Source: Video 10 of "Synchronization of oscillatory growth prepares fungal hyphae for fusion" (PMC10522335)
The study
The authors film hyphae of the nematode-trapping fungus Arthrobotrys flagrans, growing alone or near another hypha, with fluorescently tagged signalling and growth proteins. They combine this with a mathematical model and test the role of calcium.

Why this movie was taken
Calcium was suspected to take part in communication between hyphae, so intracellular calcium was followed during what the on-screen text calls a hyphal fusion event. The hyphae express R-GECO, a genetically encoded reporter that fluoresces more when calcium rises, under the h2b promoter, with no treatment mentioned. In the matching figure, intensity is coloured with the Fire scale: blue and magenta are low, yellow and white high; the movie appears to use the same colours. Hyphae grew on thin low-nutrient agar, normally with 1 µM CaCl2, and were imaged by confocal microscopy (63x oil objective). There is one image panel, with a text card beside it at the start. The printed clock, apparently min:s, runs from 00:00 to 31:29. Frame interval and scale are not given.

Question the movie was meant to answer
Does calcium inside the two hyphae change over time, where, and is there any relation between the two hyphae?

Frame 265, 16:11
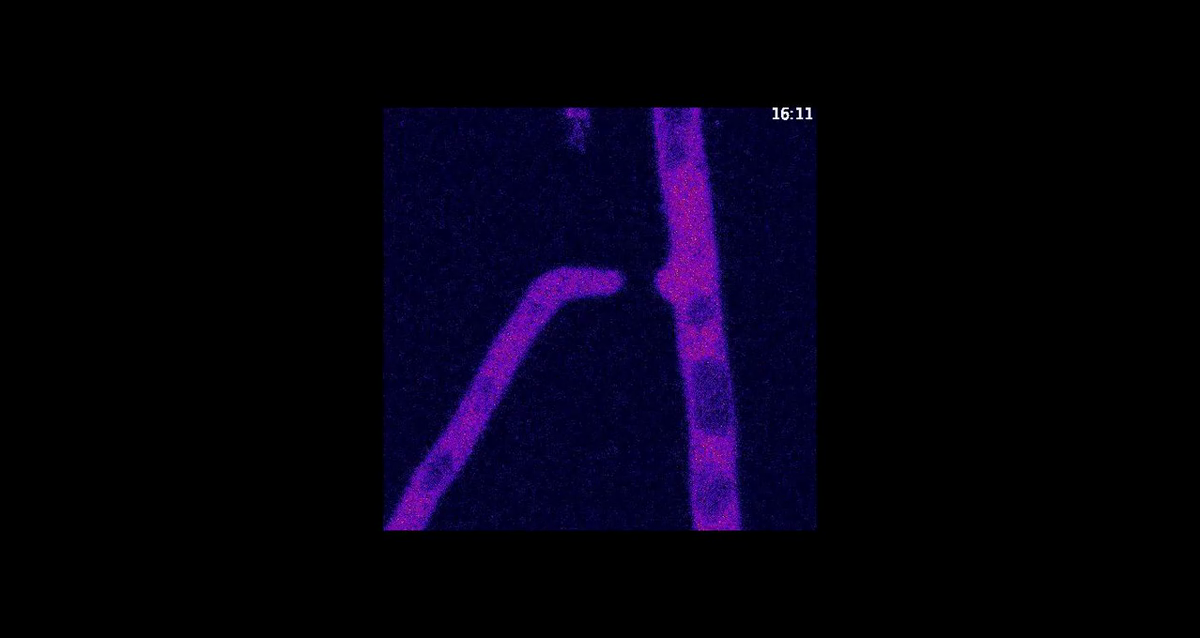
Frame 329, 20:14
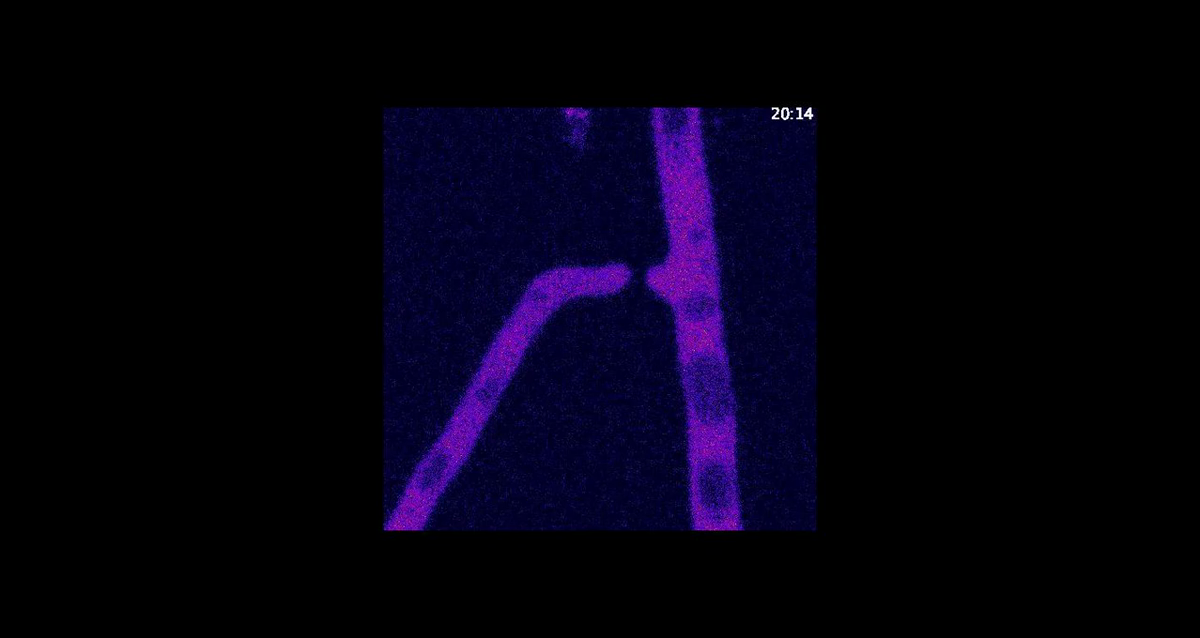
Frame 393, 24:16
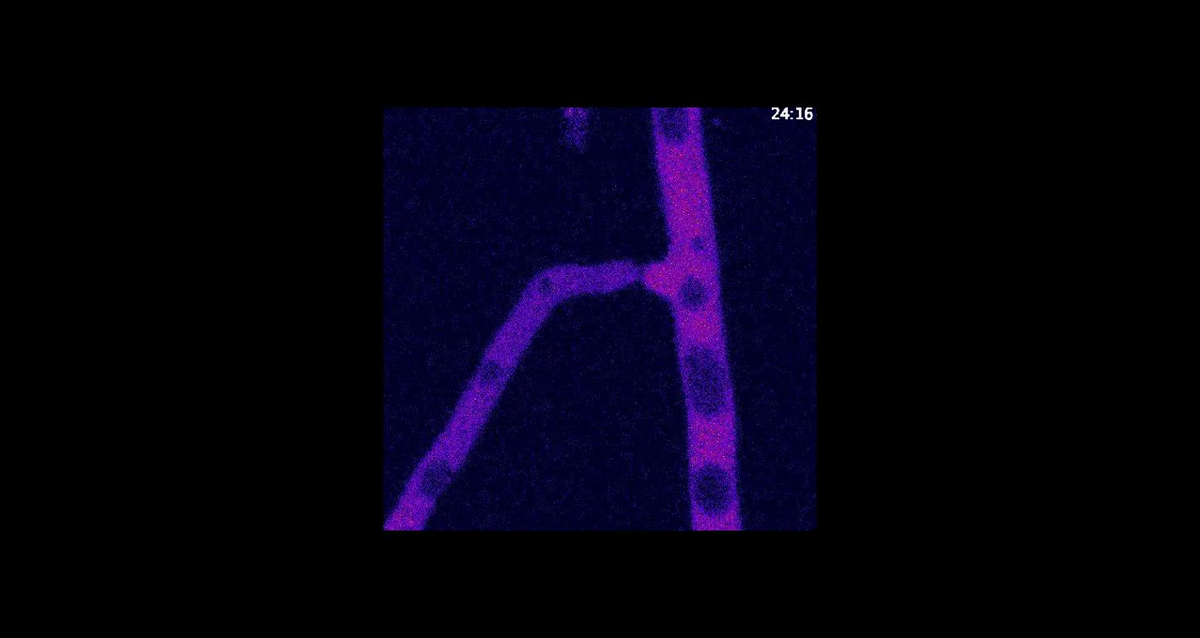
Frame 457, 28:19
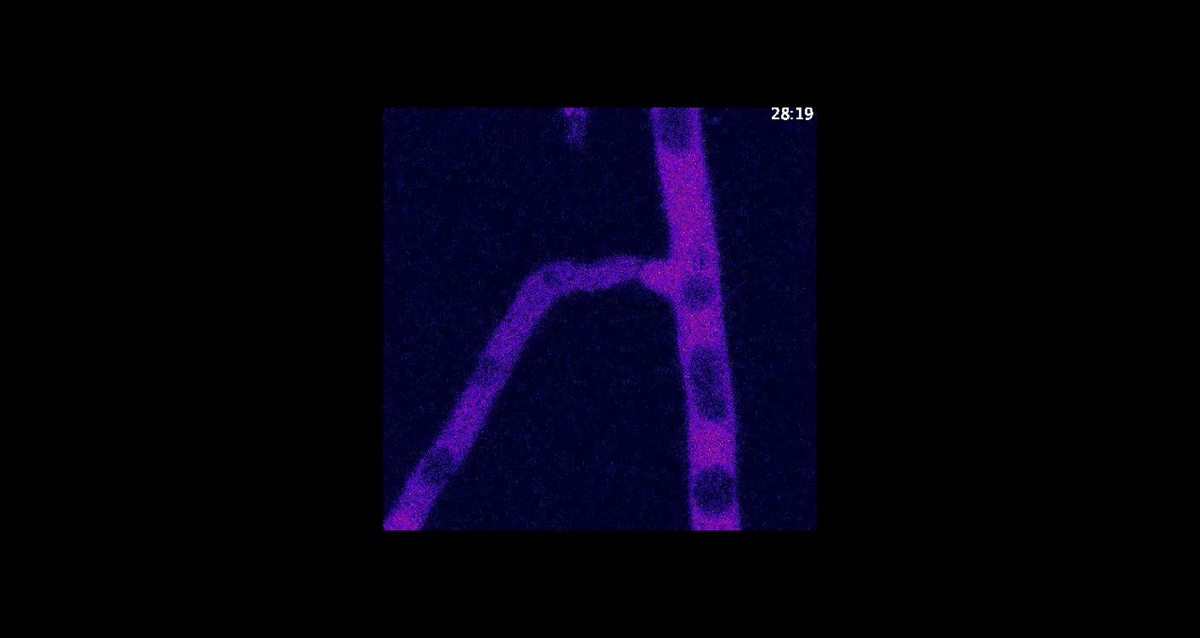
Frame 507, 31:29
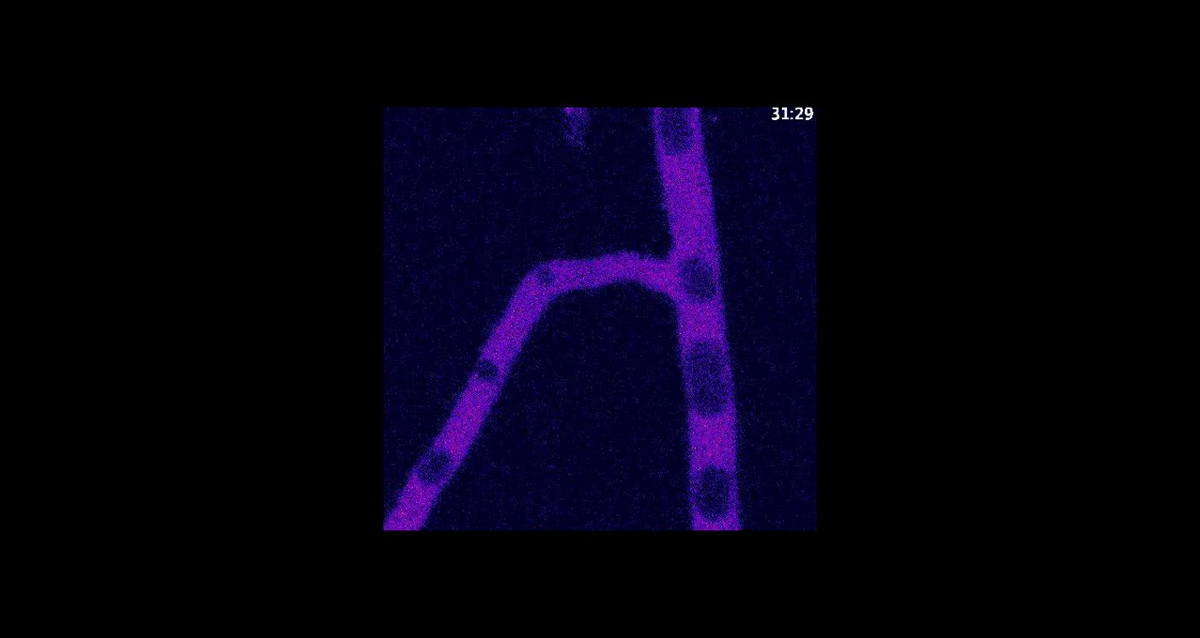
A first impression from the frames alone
The flank keeps its calcium rhythm without its partner's pulses and runs faster, as if released from coupling. Seen in frames (peak times from the notes): while both hyphae pulse, flank peaks from 01:31 to 17:42 average about 108 s apart. After the tip's last faint pulse near 22:00, flank peaks fall at about 22:53, 24:30, 26:10, 27:49 and 29:28, about 99 s apart and at lower amplitude. The difference is about one image per cycle, but over four cycles it adds up to well beyond the 7.6 s sampling. Inference: the flank has its own oscillator and does not need an incoming pulse for each turn. Mutual coupling may hold both hyphae in antiphase at a slower common period. That differs from a strict relay, in which each send triggers the next reply. Contact, wall stress or slow drift could also change the period.

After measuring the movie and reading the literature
Paired hyphae's calcium rhythm quickens around contact
In one filmed pair of fungal hyphae, one cell kept pulsing calcium after its partner's pulses faded and its rhythm became about a tenth faster, but in a second pair both cells sped up before touching while both still pulsed, so losing the partner is not needed for a faster rhythm and the cause is untested.

The claim that release from coupling speeds up the flank is untested: no partner was removed in any movie, and Video 10 cannot date the change. What follows rests on two calcium pairs.

The wide hypha in Video 10 does keep pulsing. Five peaks appear together in flank, bud and upper hypha after 22:50, weakening but above chance. The tip's antiphase pulses fade gradually and fall below detection after about 22:52; up to roughly 15% of their first size could remain. The last flank peak is cut off when the tip brightens and the bud dims, as expected if the cytoplasms mix (mixing is inferred).

The late period is shorter: 96.9 s over 4 intervals against 107.5 s over 9, or 98.6 s over 3 without the last peak (p=0.024 against all earlier intervals). Late peaks are hard to time. Fits to peak times suggested that quickening began minutes before the tip fell silent. The safer test on intervals does not confirm it: p=0.05 to 0.22, and a step exactly at silence, an earlier step and a steady drift fit about equally.

Video 11, the only other calcium pair, is the useful comparison. For ten cycles both hyphae hold about 100 s. In the last cycles before contact the left goes to 85.3 s (3 intervals, p=0.004) and the right to 81.5 s (2 intervals, p=0.017), still alternating. Losing a partner is therefore not needed for quickening. Those splits were made after seeing the data, and one right peak is poorly timed. SofT in Video 5 and actin in Video 9 also run faster around contact, more coarsely.

I therefore favour quickening linked to closeness or contact, at about even odds. Release, slow ageing or light drift, and chance remain. The paper's single hyphae are slower than or comparable to pairs, which does not favour release, but no solitary calcium period is given. Persistence agrees with the autonomous oscillators the paper already describes, yet touching cells are not isolated cells.

Persistence is plotted without comment in Fig. 4b. The paper reports slowing, then speeding up, at entry to the dialogue, and one pooled calcium period. Neurospora germlings also oscillate alone. What may be new is further quickening inside the dialogue just before contact: 1 of 1 pair where it could be resolved. Measuring interval against gap in the 24 R-GECO hyphae already filmed, and removing one partner, would decide it.

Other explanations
1. Release from coupling (first reader), about 20%. For: the shortest mean period follows the tip's silence, and a step at 22:52 is as good as any interval model (59.2). Against: Video 11 quickens more with both cells pulsing; the paper's single hyphae are slower than pairs on average (SofT 137 against 104 s, MakB 130 against 117 s), although the text calls the SofT values comparable, and no solitary R-GECO period is given.
2. Slow drift from age, light or warming, about 20%. For: a linear trend fits Video 10 as well (59.6), amplitude and tip baseline fall. Against: Video 11 shows no trend for ten cycles and then shortens. Not excluded; time, gap and contact run together in every movie.
3. Timing noise or chance, about 10%. For: 3-5 late intervals per series, 10-15 s late peak errors, post hoc splits. Against: the difference survives dropping the last peak (p=0.024).
4. The tip still sends pulses below detection (compatible with any of these): limit about 15% of first size.

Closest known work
Nearest: PMC10522335 (source, opened). Same pair; autonomous oscillators, slowing then speeding up into antiphase, T2 outlasting T1 in Fig. 4b. Left as new: the cycle-by-cycle late period, i.e. further quickening inside an established dialogue near contact.
PMC13075794 (opened in part): Neurospora EOP-1 oscillates in single germlings at a frequency consistent with pairs, and through post-fusion. Same: no partner needed. Differs: protein recruitment, other species; no quickening in the passages read, and no slower coupled period.
PMC4238974 (not opened, abstract opening seen): MAK-2 and SOFT alternate about every 8 min in Neurospora.
PMC8780837 (not opened, abstract opening seen): calcium drugs and cell fusion in Fusarium.
Goryachev et al. 2012 was not opened.

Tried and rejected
My earlier claim that Video 10 itself dates the quickening about 5 minutes before silence is withdrawn: it held for peak-time fits but not for interval tests. The description of Video 11 as a steady 105 to 90 s drift is also withdrawn: it is about 100 s, then a late drop. Fire-scale inversion spiked in some frames; red-channel means were used for timing. Apex tracking fails after contact, so fixed tip-arm regions were used. Tip peaks seemingly in phase with the flank at 15:55 and 17:43 did not hold up. The random-period null is weak in short windows. In Video 5 regions overlap at the junction after contact, and tip and flank peaks there coincide, so phase is not used. Video 9 has no clock and its images were dropped or merged by my duplicate filter, so its intervals are approximate.

